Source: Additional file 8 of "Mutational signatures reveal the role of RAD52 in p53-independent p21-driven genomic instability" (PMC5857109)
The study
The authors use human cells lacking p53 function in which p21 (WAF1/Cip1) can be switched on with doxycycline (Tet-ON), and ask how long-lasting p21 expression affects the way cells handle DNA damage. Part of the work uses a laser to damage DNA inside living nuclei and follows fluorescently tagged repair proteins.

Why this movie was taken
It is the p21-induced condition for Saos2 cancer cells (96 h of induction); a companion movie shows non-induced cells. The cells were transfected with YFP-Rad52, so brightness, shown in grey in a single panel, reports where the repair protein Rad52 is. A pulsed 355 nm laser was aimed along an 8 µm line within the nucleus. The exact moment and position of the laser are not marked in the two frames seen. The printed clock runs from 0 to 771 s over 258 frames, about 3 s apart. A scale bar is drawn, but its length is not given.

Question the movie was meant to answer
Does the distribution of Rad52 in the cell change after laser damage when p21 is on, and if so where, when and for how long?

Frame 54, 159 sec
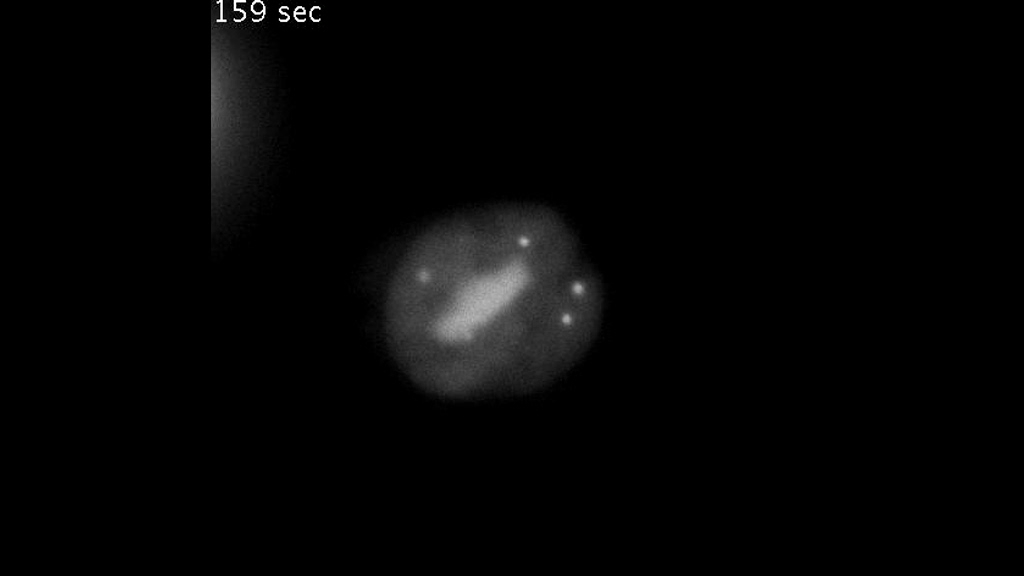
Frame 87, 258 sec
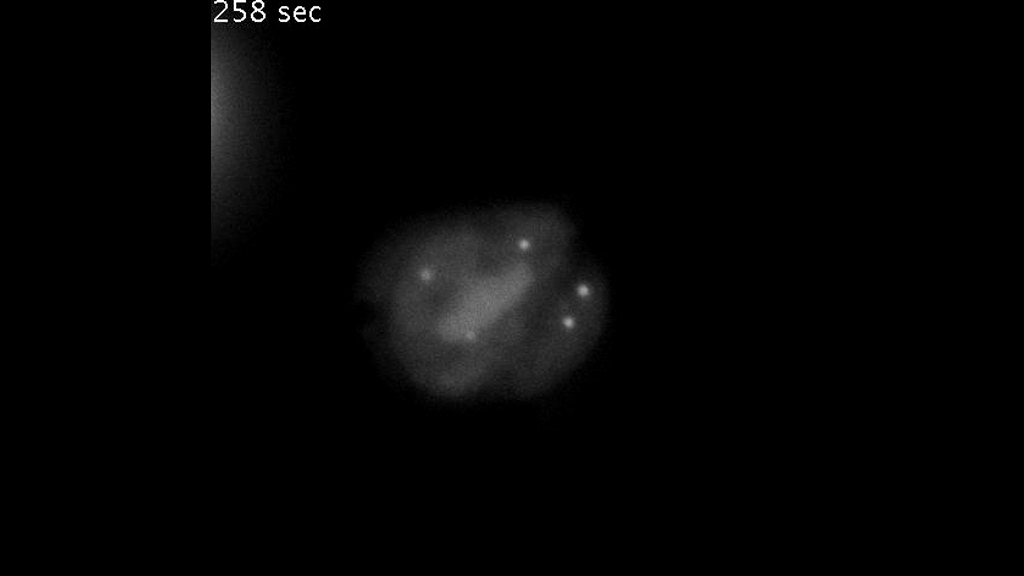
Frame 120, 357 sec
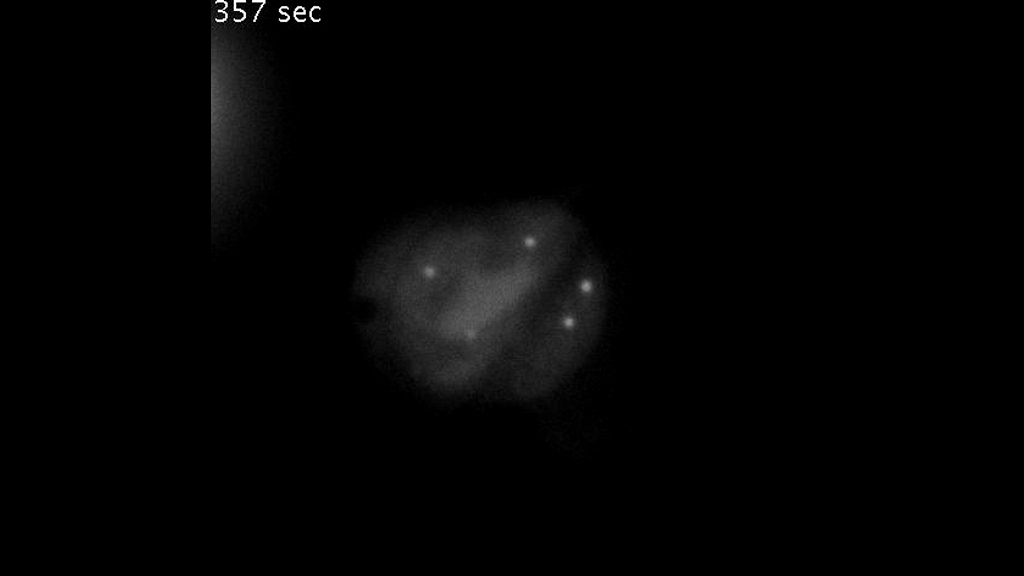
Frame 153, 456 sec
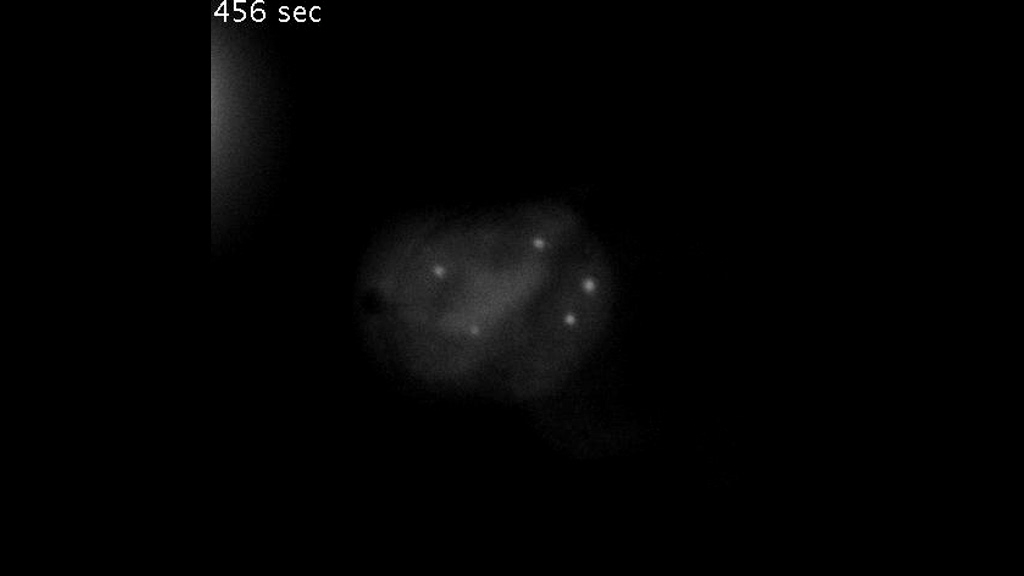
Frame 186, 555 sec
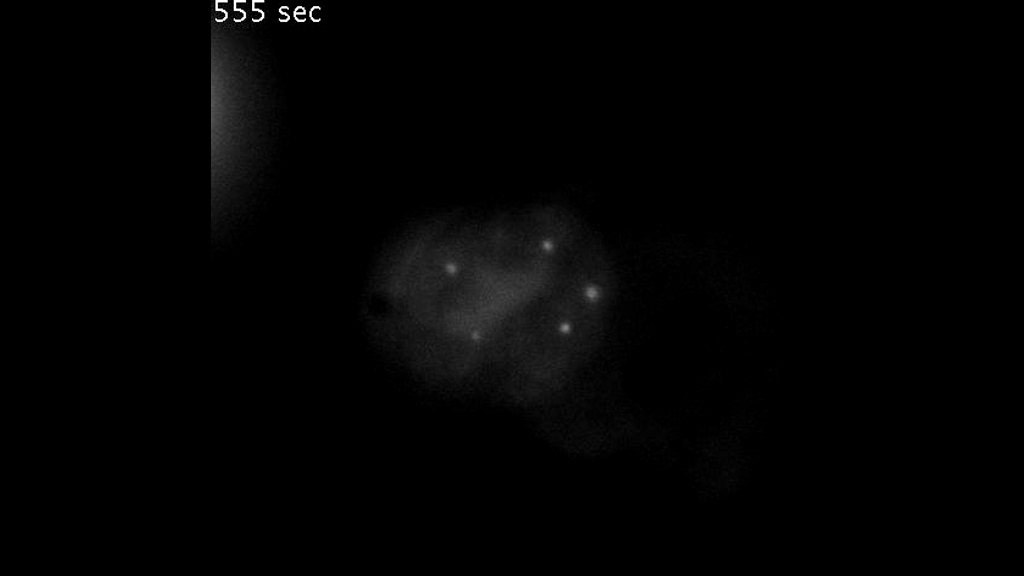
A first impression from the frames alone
Older foci keep their Rad52 while the laser track and diffuse pool drain. Seen: the track loses most of its signal, fastest from about 120 to 300 s, and the nucleoplasm keeps fading, yet the four foci stay compact and clearly visible to the end. No row of new foci forms on the track. Inference: Rad52 is held in two different states, stable in the foci and loosely exchanging on fresh damage. The foci also act as an internal control, since uniform bleaching or chemical quenching of YFP should dim them in parallel. Known: YFP is sensitive to acid and chloride, so this control matters in a stressed cell.

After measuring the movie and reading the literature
Old Rad52 foci outlast laser track and nucleoplasm
In one injured human cancer cell, bright Rad52 spots present before the laser cut kept about three quarters of their signal for 11 minutes, while Rad52 on the fresh damage lost about 85 % and the freely moving Rad52 in the nucleus about 75 %.

No FRAP, z-stack or RPA marker exists for this cell, so how tightly Rad52 is held is inferred. What is seen is one nucleus.

In it, all four older Rad52 foci outlast both the laser track and the diffuse pool. Between about 90 and 760 s the foci fall to 0.78, the nucleoplasm to 0.25 and the track's excess to 0.15. Foci do not widen, and the track loses protein rather than merely spreading. The neighbouring nucleus falls to 0.76, so field-wide bleaching could explain the foci's loss but not the rest. A clipped black level could have faked the diffuse loss; a regression puts the hidden offset at only 5-10 grey levels here.

The cell is injured: its nucleus deforms around a vacuole from about 130 s, and YFP appears in formerly black cytoplasm from about 350 s. The simplest reading is that soluble Rad52 escapes and loosely held Rad52 leaves fresh damage, while old foci keep theirs, much as in the Triton pre-extraction of Fig. 5b. Leakage cannot be balanced against cytoplasmic gain.

Persistence alone does not prove slow exchange, since saturated sites can stay full. The laser pulse is a better test: it dims the nuclear total to about 0.6, while the foci step to 0.89 and stay there for 70 s. The four foci differ (1.02, 0.90, 0.89, 0.78), and the neighbour's 18 % rise would lower their mean to about 0.76. Partial exchange, fresh recruitment, overexpression clumps or assemblies frozen in a dying cell remain possible. Published work reports fast Rad52 exchange in foci.

The other movies narrow the claim. Foci outlast the track in 1 of 2 measurable cells: yes in induced Li-Fraumeni; no in non-induced Li-Fraumeni, where the track excess stays level (9.7 to 9.6) while foci fall to 0.78. Foci outlast the diffuse pool in 2 of 3, both weakly; after offset correction the non-induced Li-Fraumeni gap shrinks to 0.78 against 0.62. In non-induced Saos2 foci fade at least as much as the pool. Hence neither a general rule nor a p21 effect is supported.

The paper plots the mean track decay for Saos2, so part of the track loss is ordinary turnover. In the passages read it does not measure the older foci live or mention leakage. I rate this as a sound single-cell measurement of a familiar distinction, bound against soluble Rad52, with one modest surprise that FRAP could settle.

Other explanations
1. Uniform photobleaching alone: cannot give foci 0.78 and track 0.15 in one nucleus. About 5 % here; it is the simplest reading of file 7 and explains much of file 9.
2. Display black offset: would fake a faster diffuse loss. Tested: too small here (5-10 levels), but about 9-13 in file 9, where it inflated the raw difference. About 2 % here.
3. Chemical quenching of YFP: should dim foci too, unless they exclude the quencher. About 5 %.
4. Focus drift or nuclear shape change as main cause: stable widths and agreement of four foci speak against; nuclear thinning may add to diffuse loss. About 10 %.
5. Saturated, high-affinity but exchanging sites in foci: explains persistence, not the small drop after the pulse unless Rad52 was gained. About 25 %; overlaps the best explanation.
6. Overexpression clumps, or assemblies frozen in a dying cell: fits all that is seen; no marker to exclude it. About 35 %; compatible with the best explanation.
7. Normal turnover of early laser recruitment: the mean Saos2 track curve also decays, so this is likely part of the track loss, without any need for injury.

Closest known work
Nearest: PMC5857109 (source, opened): Rad52/RPA foci resist detergent; Saos2 track decays.
PMC7924958 (opened): yeast single-molecule tracking, Rad52 residence in foci about 240 ms; cites mammalian FRAP (Essers 2002) as showing rapid exchange of Rad52 in foci while Rad51 is immobile. Same protein, opposite direction.
PMC7000754 (opened): yeast Rad52 foci lose signal quickly in FLIP; same kind of test, opposite result.
PMC3408406 (opened): first Rad52 foci visible ten minutes after carbon ions; consistent with no new foci on this track.
PMC5042393 (opened): review; no exchange data in passages read.
PMC9617480 (listing only): laser microirradiation can rupture the nuclear envelope.
Essers 2002 was not found by search and not read.
Left as new: only the live side-by-side comparison of old foci and fresh track in one human nucleus, and foci that barely follow the label dilution; both n = 1.

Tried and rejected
Repeated frames: no identical neighbouring frames. Display rescaling at the pulse: neighbour does not step down. Track loss by spreading only: integrated profile falls too. Hidden black offset: measured, too small to explain this movie, but it weakens file 9. A general rule 'stable foci, loose track': contradicted by file 9. p21-specific retention: cannot be judged from one cell per condition; weak retention in non-induced file 9, none in non-induced file 7. Pulse dilution in files 9 and 10: pool drop too small and foci too noisy. File 7: early saturation hides foci. Mass balance: not possible with clipped black. The regression for leakage after 90 s is distorted by nuclear shape change and was not used. File 3 (Polκ) viewed for context only.

